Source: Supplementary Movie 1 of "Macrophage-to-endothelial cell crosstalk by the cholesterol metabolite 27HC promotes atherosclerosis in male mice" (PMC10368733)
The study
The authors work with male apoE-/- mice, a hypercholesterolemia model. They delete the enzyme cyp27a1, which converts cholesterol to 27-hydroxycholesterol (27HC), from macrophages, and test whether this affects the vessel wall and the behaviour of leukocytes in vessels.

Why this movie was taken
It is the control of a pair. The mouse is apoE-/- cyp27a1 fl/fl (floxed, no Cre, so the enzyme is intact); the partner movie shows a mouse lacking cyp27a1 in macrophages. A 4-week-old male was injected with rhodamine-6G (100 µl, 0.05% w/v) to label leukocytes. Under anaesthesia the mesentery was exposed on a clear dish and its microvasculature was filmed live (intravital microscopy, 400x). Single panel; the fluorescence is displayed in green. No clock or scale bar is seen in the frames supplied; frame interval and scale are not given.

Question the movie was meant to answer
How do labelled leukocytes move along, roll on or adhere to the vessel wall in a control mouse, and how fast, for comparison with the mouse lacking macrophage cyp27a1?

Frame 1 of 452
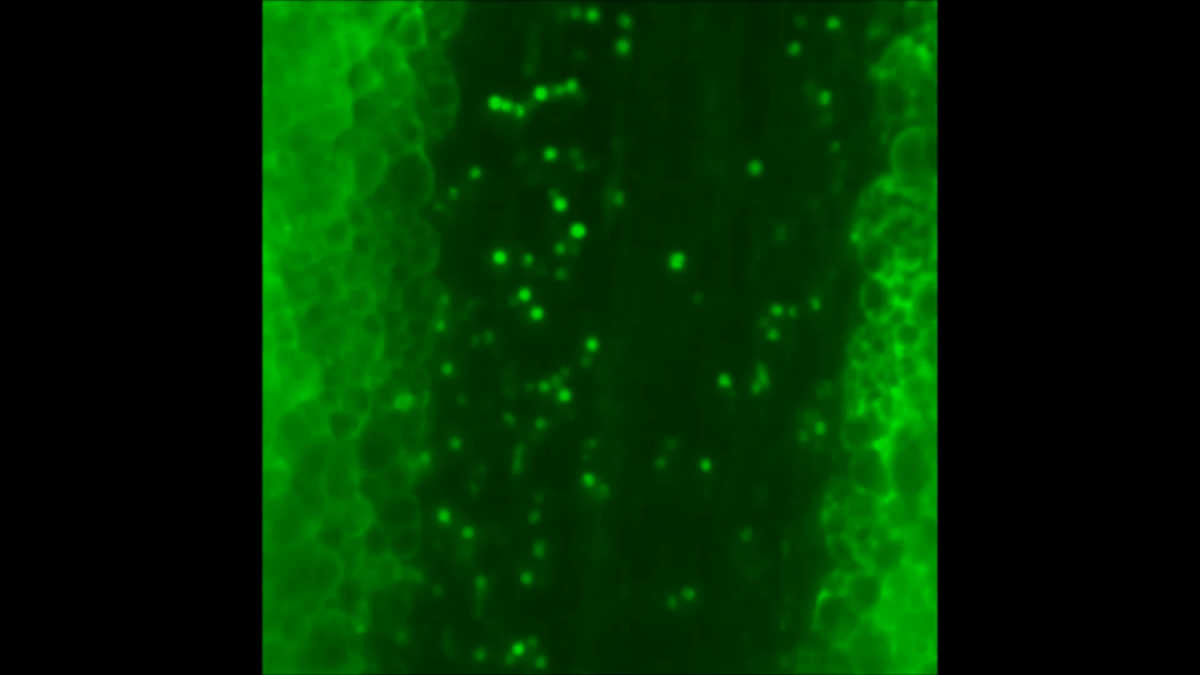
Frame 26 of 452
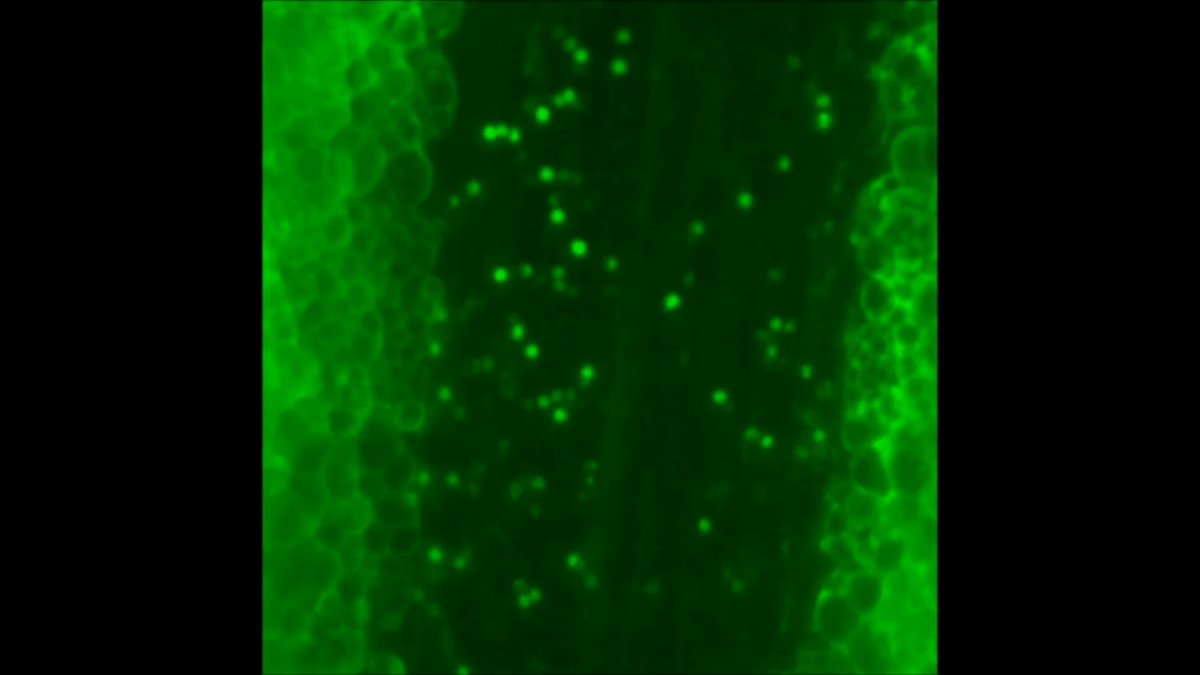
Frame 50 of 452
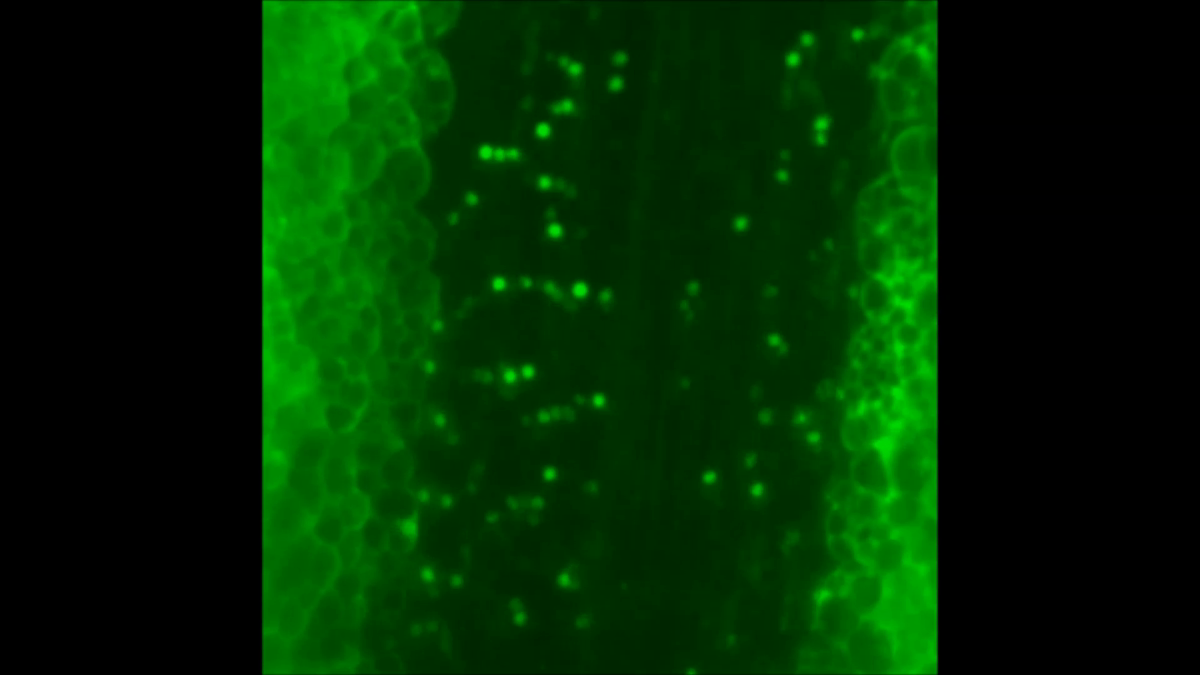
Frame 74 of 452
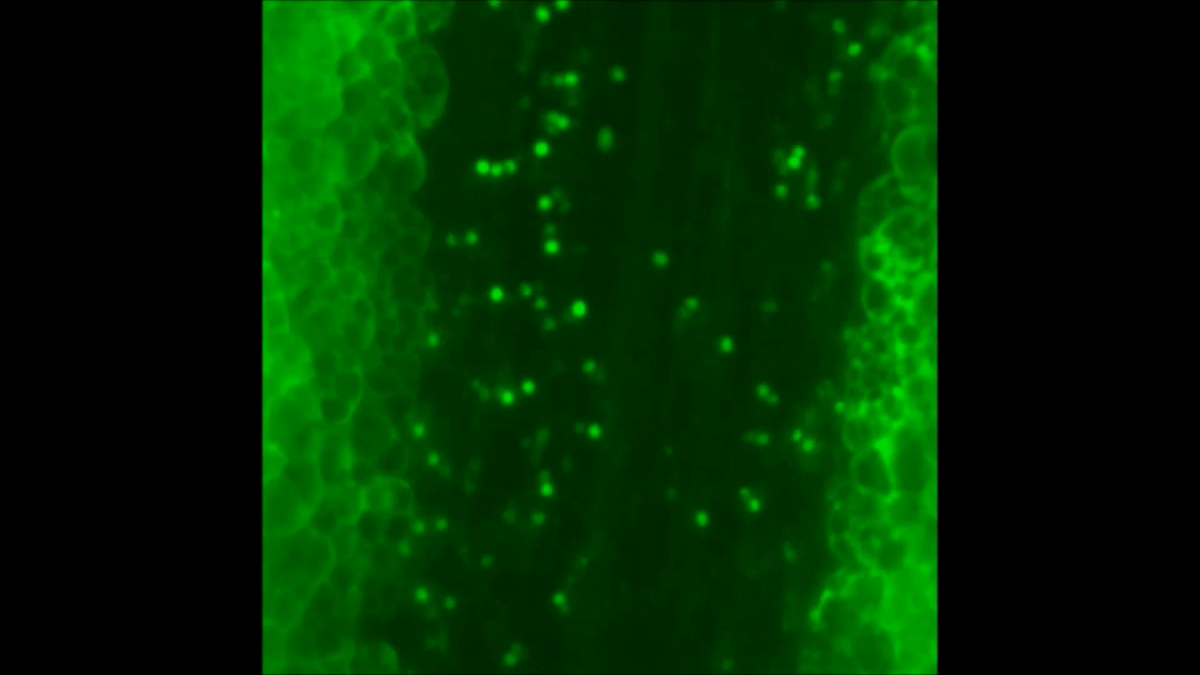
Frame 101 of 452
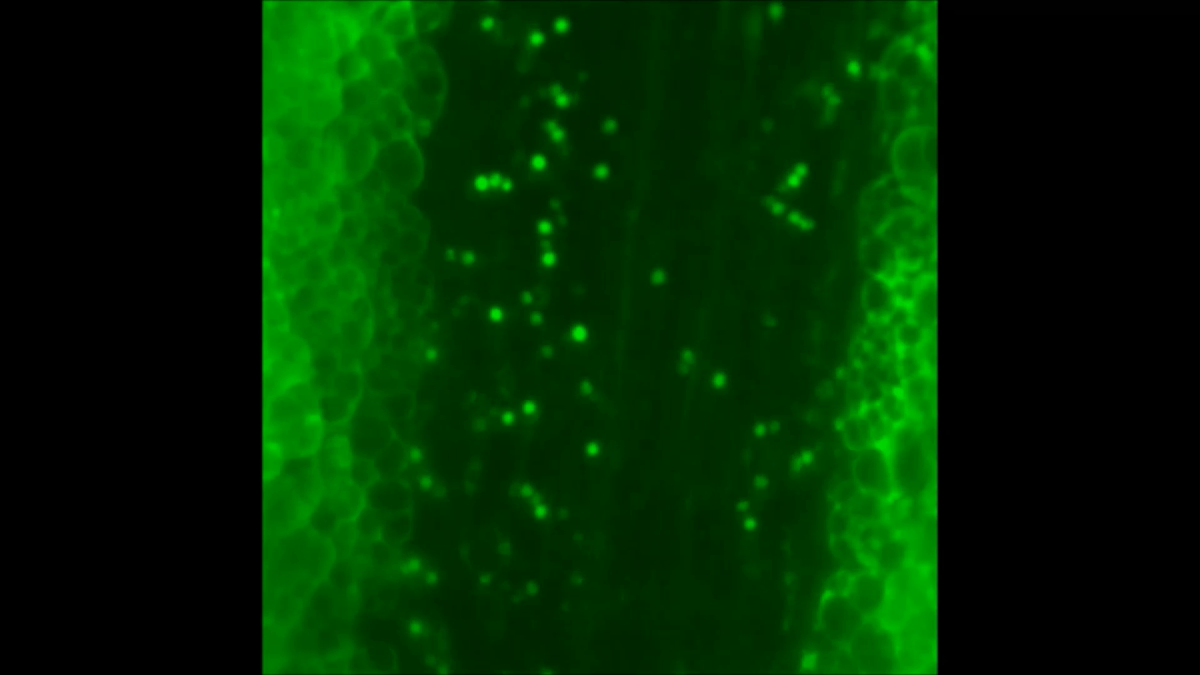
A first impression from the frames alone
Individual leukocytes appear to change rolling speed at the same place, at different times. By eye on the contact sheets, three bright leukocytes can be followed for nearly the whole movie: a lone cell on the denser side, the brightest member of the initial chain of three, and the brightest cell upstream of mid-field. Each creeps at under about one diameter per 25 frames just upstream of mid-field. Each then moves at roughly one and a half to two diameters per 25 frames after passing mid-field. The lone cell makes this change around frames 203-296, and the other two around frames 371-440. The lone cell slows again farther downstream. A change tied to place rather than time suggests the wall is patterned (selectin density, glycocalyx, endothelial subtype) or local shear rises there (side branch, narrowing). The later slowing argues against simple tapering alone. Matching by eye across sparse frames makes the speeds approximate.

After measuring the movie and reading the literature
Rolling white cells slow at fixed wall spots
In three filmed mouse vessels, white blood cells rolling along the wall tended to slow down and speed up at the same small spots as other white cells that passed there at other times, as if the wall were a fixed patchwork of easier and harder places to roll.

The tests that would name the cause, staining the endothelium and measuring local flow, cannot be run on these films. The first reader's exact claim also came out only partly right: of three bright cells said to speed up at one place, two do so near y=400-410, one of them with earlier bursts, while the third makes an abrupt slip at y=305.

What is left is broader and better supported. Rolling leukocytes move unevenly, and part of the unevenness belongs to the place on the wall. In Movie 1, 154 of 182 testable tracks ran slow and fast where other cells, passing about 100 frames or more earlier or later, also ran slow and fast. The pair correlation was 0.305 against a chance spread of 0.026. It nearly vanished 12-24 px along the flow, and cells elsewhere at the same moment did not agree (0.000). Maps from early and late cells matched best when aligned (0.38; maximum 0.25 at shifts of 24 px or more). There is also a broad downstream speed-up on the denser side: 10 of 10 tracks were faster just past mid-field than just before.

I looked for artefacts. Static background subtraction left the effect. Artificial spots with shuffled speeds gave none (-0.029), and with true speeds gave it back (0.321). Compression blocks explained under 0.3% in Movie 1, though 2% in Movie 2. Removing track parts near static objects left 0.290, and 0.252 under a strict mask.

Movie 4, with an oblique vessel, repeats it (139 of 167 tracks, r=0.252). Movie 2 repeats it weakly (22 of 27 tracks; its aligned map match hardly beats the best misaligned one). Movies 3 and 6 could not be tested, and Movie 5 was only viewed. Results that fit less well: the sparse side of Movie 1 is weaker (0.145-0.189); faint cross-vessel coherence in Movie 1 is absent elsewhere; and in Movies 4 and 2 near-in-time pairs agree less than far ones.

The likeliest cause is a patchy endothelial surface, sticky or uneven, but this is inference. Local shear may explain the broad speed-up.

The paper plots only mean velocities (Figs 1s,t and 2a,b). The nearest paper opened, PMC10587353, shows stop-and-go rolling and regional speed differences, without testing repeat spots. Older biophysics work, recalled but not found, probably covers the general idea, so I call this a new case of a known kind.

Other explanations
1) Local shear from taper or a side branch: can explain the broad speed-up in Movie 1 (about 0.5 for that part); a smooth change does not give a 20-px pattern (about 0.1 for that part). No flow measurement.
2) Endothelial relief (nuclei, junctions): fits the length, cannot be tested here; about 0.25.
3) Stuck cells or debris as obstacles: tested by masking. The effect stays at 0.25-0.29 in Movie 1, 0.23-0.24 in Movie 4, 0.33-0.39 in Movie 2. The strictest mask leaves few tracks (45 in Movie 1, 19 in Movie 2), and unlabelled obstacles are invisible; about 0.05.
4) Centroid pull, pixel or compression locking, tracker bias: tested, excluded; <0.03. Folding in Movie 2 gave 2% of variance, not fully negligible.
5) Common tissue motion or pulsation: same time/other place r=0.000 in Movie 1; tiny 0.010 in Movie 4 (p=0.0099, floor) and 0.037 in Movie 2 (p=0.09); <0.03 as main cause.
6) Cells moving in company: may raise near-time agreement in Movie 1 (0.48); cannot explain agreement over 100 frames apart.

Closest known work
PMC10587353 (opened at search passages): nearest opened. Human oral mucosa; single leukocytes roll stop-and-go in inflamed tissue, and speed differs between centre and periphery of a lesion, which the authors relate to endothelial adhesion molecules. Same: unsteady rolling and region-dependent speed. Differs: passages read do not test whether different cells change speed at the same wall spot. Left as new: the cell-by-cell repeat at one-to-two-cell scale.
Abstract openings only: PMC11351379, heterogeneous endothelial activation and adhesion-molecule expression in septic lung; PMC9715433, hot spots for lymphocyte exit in high endothelial venules; PMC4396399, endothelial P-selectin mobilisation drives rolling.
Memory only, not found in the searches: older work on rolling-velocity variation in venules and on endothelium (Damiano 1996; Goetz 1994; Kim and Sarelius about 2004). These are leads that make the general idea likely to be known.

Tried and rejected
One-step mid-field model for the three cells: holds for 2 of 3 at best. Time-locked change: rejected. Lateral position as predictor: R2 0.029, p=0.31. Background pull, compression blocks, tracker bias: rejected. Static obstacles: masked, effect stays. Cross-vessel bands: not repeated in Movies 2 and 4. Repeat spacing near 100 px: not claimed. A first loop over all other movies ended without output and was rerun in parts. Comparing patch strength between genotypes: not attempted (one mouse each, no scale). Not possible here: endothelial staining, tracer flow.

